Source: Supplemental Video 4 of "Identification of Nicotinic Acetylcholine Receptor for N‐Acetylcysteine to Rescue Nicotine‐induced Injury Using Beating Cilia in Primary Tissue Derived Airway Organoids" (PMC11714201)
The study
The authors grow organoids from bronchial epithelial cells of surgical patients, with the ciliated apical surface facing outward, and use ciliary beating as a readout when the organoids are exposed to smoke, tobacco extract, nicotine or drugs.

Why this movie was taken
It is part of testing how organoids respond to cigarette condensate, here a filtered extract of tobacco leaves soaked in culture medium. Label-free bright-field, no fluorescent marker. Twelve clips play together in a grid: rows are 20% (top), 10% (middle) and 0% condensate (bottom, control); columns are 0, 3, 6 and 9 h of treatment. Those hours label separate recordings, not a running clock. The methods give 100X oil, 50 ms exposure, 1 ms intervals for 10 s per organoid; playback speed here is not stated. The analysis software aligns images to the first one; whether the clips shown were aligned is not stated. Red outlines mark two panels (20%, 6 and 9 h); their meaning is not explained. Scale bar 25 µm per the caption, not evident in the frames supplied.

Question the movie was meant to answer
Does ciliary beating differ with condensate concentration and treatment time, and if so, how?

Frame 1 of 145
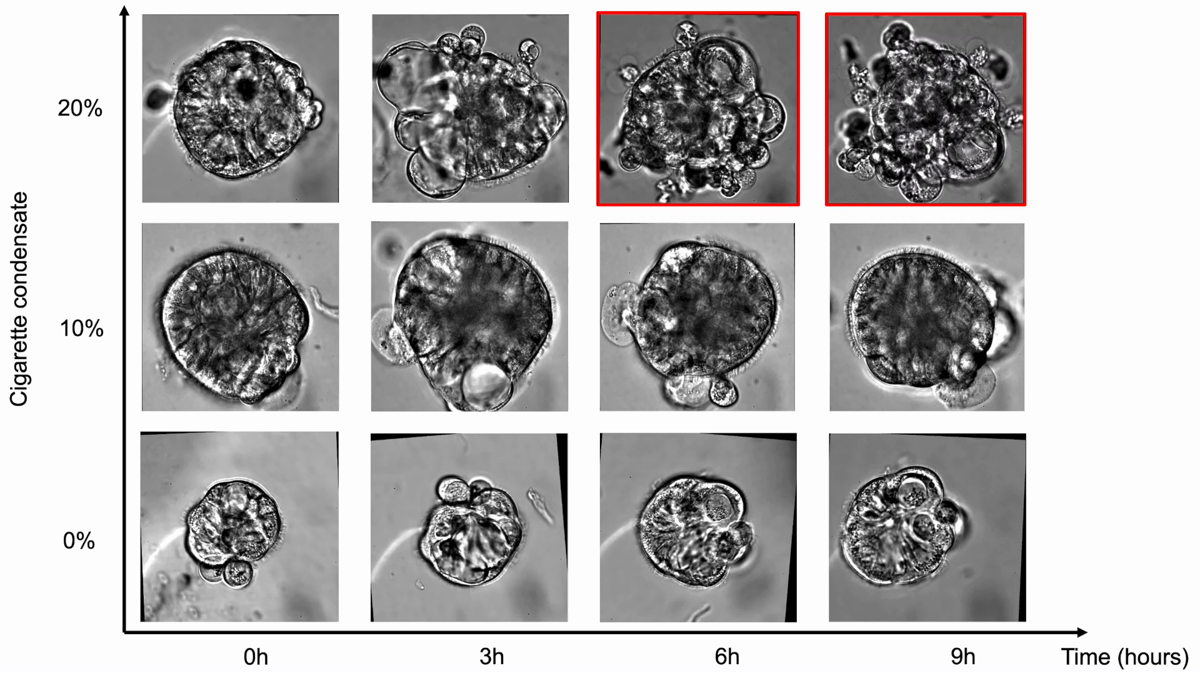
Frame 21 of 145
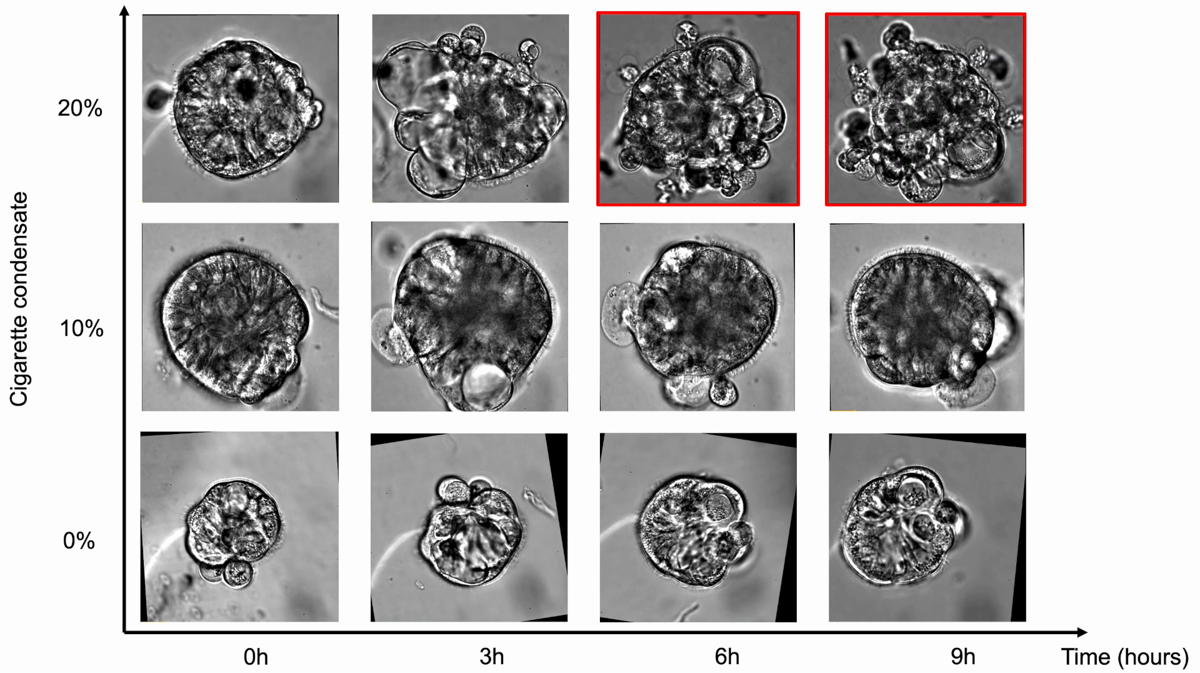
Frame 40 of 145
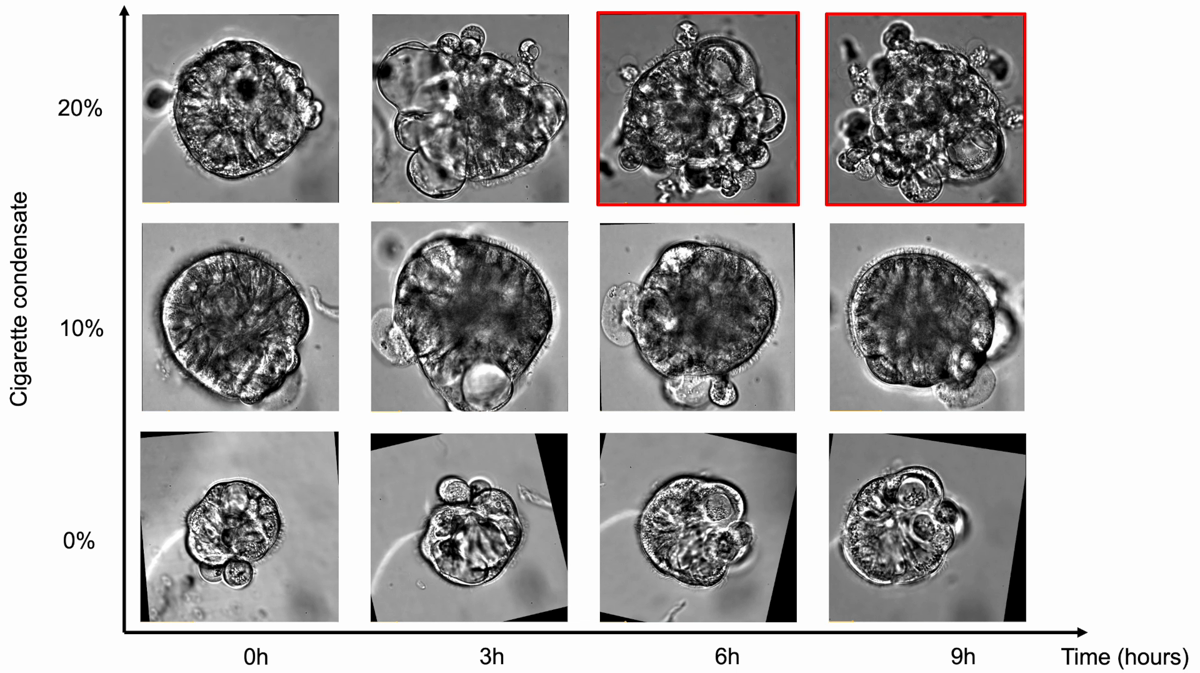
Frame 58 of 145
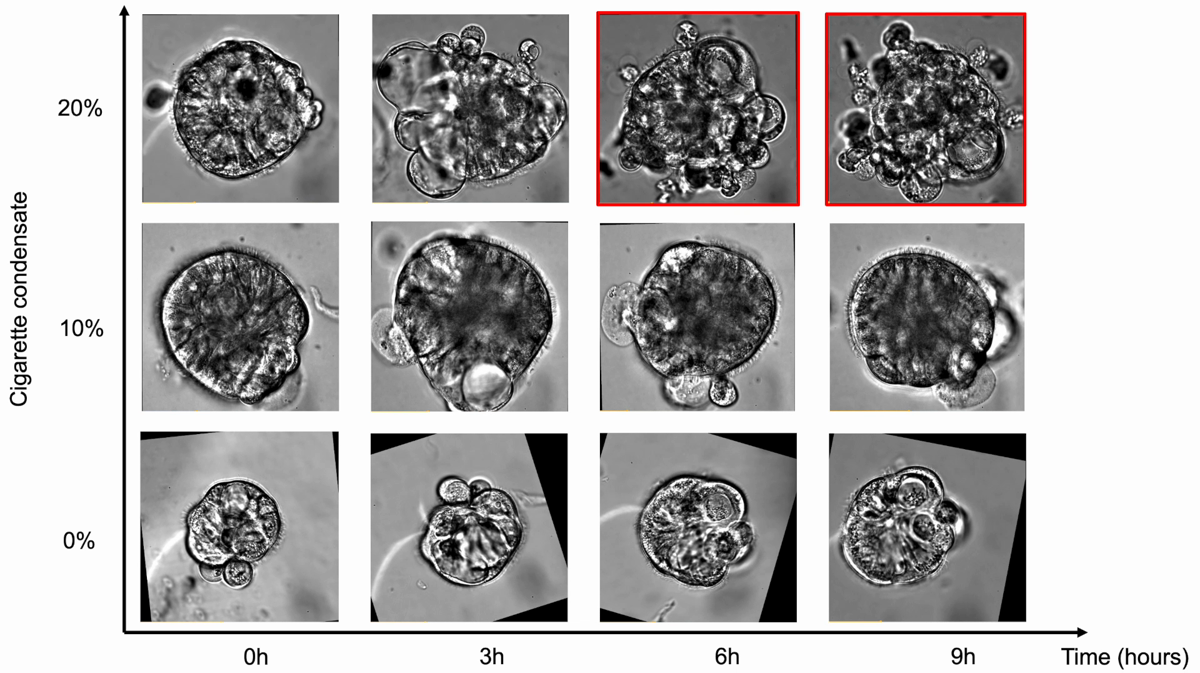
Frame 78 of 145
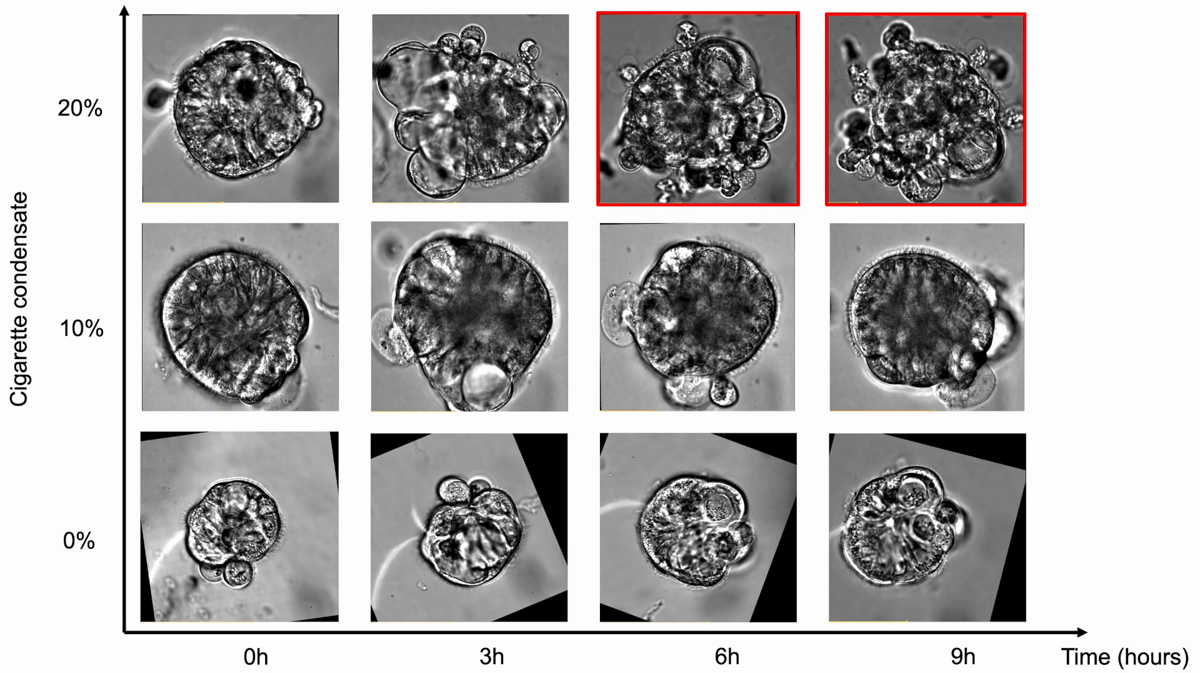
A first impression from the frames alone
Arrested cilia stay attached and hold one pose, so the pose itself could reveal the cause. Seen (notes): cilia stand at both time points and hold the same positions in every sampled frame, while faint shifts of loose debris show that the recordings are live. Established knowledge: axonemes that run out of ATP tend to lock in rigor, whereas other kinds of arrest can leave a shared, uniform posture. Inference: mixed bent and straight poses would favour energy failure, and a common tilt would favour a signalling arrest. The notes report stillness but not pose, and the supplied images are too coarse to classify it. Arrest without deciliation suggests a step that may be reversible before the epithelium is lost.

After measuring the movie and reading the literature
Poisoned airway cilia stop but stay attached
In the two recordings made after six and nine hours in strong tobacco-leaf extract, short stretches of what look like cilia remain attached and almost motionless, but the way they lean has not been shown to reveal why they stopped.

The tests that would settle cause were never made in anything I could open: no ATP, calcium, washout or EM of arrested organoids. Two I could have used, measured lean under adiphenine and full-rate recordings, are missing here. So the proposal that pose reveals cause is untested and, on present evidence, unsupported.

What is seen is narrower. Organoids after six or nine hours in 20% tobacco-leaf extract are badly blebbed, yet short arcs still carry a fringe of roughly ciliary height. I traced four arcs in two recordings. None of the four beats: their change over time equals 0.06-0.12 px of movement, against 0.58 px in both beating arcs at 10%, 9 h. Debris drifts and progress bars advance, so the clips run. Stillness is not perfect everywhere: the left arc at 6 h and the right arc at 9 h sit at 2.0 and 2.4 times the interior noise floor, so faint motion below about 0.08 µm remains possible. Sampling is poor, with about 59 distinct frames and many near-identical steps in the 9 h panel. Aliasing is unlikely to hide ordinary beating, because a 50 ms exposure would blur tufts that stay resolved.

"Stay attached" is patchy and, without a stain, inferred.

Pose is partly readable. One 6 h arc is upright (-3 deg), the other unstable; the two 9 h arcs lean about +38 and -30 deg. There is no single shared tilt. Nor are patches uniform: thirds of one arc differ by 17-50 deg. Local beat axis, 3D projection or bleb distortion could each do this (inference).

Adiphenine, treated by the authors as a receptor blocker, also leaves almost still fringes, upright on one edge at 10 mM and slanted on another at 5 mM. That weakens a rule of mixed pose for energy failure and shared tilt for signalling. It does not refute it: two organoids, two doses, judged by eye. The condensate-without-NAC organoid in Video 8 also ends almost still with fringe left, making two of three other movies opened.

The arrest is the paper's own conclusion (Fig S6), as is its precedence over cell death (Fig S7); I could read only those legends. Figures 2, 3, 5 and 8 show matching losses under smoke, nicotine and adiphenine. The nearest other paper I opened shows ciliostasis, reversible at 2% salt, in pig lung slices. Only the lean description is left as new, without demonstrated meaning.

Verdict: an expected observation in two recordings, with an untested diagnostic inference. Useful next: full-rate imaging, ciliary staining, washout and ATP reactivation.

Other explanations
Rivals overlap and are not exclusive.
1. ATP depletion with rigor, as a contributor: about 0.2. For: lean differs between arcs and within arcs, cells badly injured. Against: no ATP measured; adiphenine also seems to give mixed leans (by eye).
2. Signalling arrest (calcium or nAChR) with a shared posture: about 0.15. For: the authors' receptor model; partial coherence within arcs. Against: opposite-signed leans in the two 9 h arcs and an upright arc at 6 h, though each cell's beat axis is unknown.
3. General cell death or toxicity, as a contributor: about 0.5. For: extensive blebbing. Against: text and Fig S9 legend report no significant organoid death over the period.
4. Frozen clip, alignment or compression artefact: about 0.03. Against: debris moves, bars advance. For: many near-identical steps in the 9 h panel.
5. Aliased beating: under 0.03. Every patch would have to lock to the frame rate and escape the 50 ms blur.
6. Residual small-amplitude beating (the first reader's own refuter): about 0.15. For: two of four arcs at 2.0-2.4 times floor. Against: 9 h fringe SD equals background.
7. Microvilli, mucus or broken axonemes: about 0.1. Height argues against microvilli; only stain or EM settles it.
8. Lean set by flow or illumination: about 0.15. Absolute shaft angles in the 9 h arcs (about 112 and 0 deg) argue against one image-wide direction.

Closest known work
Nearest opened: PMC6052543 (passages). Hypertonic NaCl stops cilia completely in pig lung slices, with full recovery after 2% NaCl. Same: ciliostasis with recoverable cilia. Differs: salt, pig, washout done, no pose. 
PMC11714201 (source, opened): same organoids and arrest; no pose or retention statement found.
PMC5187524 (opened, passages): review; smoke and other agents alter beat frequency, smoke caused cilia loss in bovine lungs in vitro. No pose, no organoids.
PMC11312401 (abstract only): isolated mouse tracheal cilia reactivated by ATP plus 8Br-cAMP, i.e. the reactivation test proposed. 
PMC10927548 and PMC10267688 (openings only): background on ATP supply and on dynein without ATP.
Left as new: only the description of tuft lean in 4 arcs, without a demonstrated meaning. Searches for pose of arrested airway cilia gave no direct match; weak evidence, since only titles and abstracts are searched.

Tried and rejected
- Whole-panel SD as the stillness test: dominated by rotating black wedges and debris; replaced by unrolled fringe bands.
- A bright Y-shaped SD feature inside the 20%, 6 h organoid: mainly one intensity step near frame 30, with a similar mark in the 20%, 0 h panel. Cause not established; not pursued.
- Lean of the beating 10%, 9 h fringe as reference: blurred by beating, not a pose.
- Not done: numerical lean and band-level stillness in Videos 8 and 11; fringe bands in the rotating 0% row; a background floor at 6 h.
- Supplementary figures as pictures: failed.

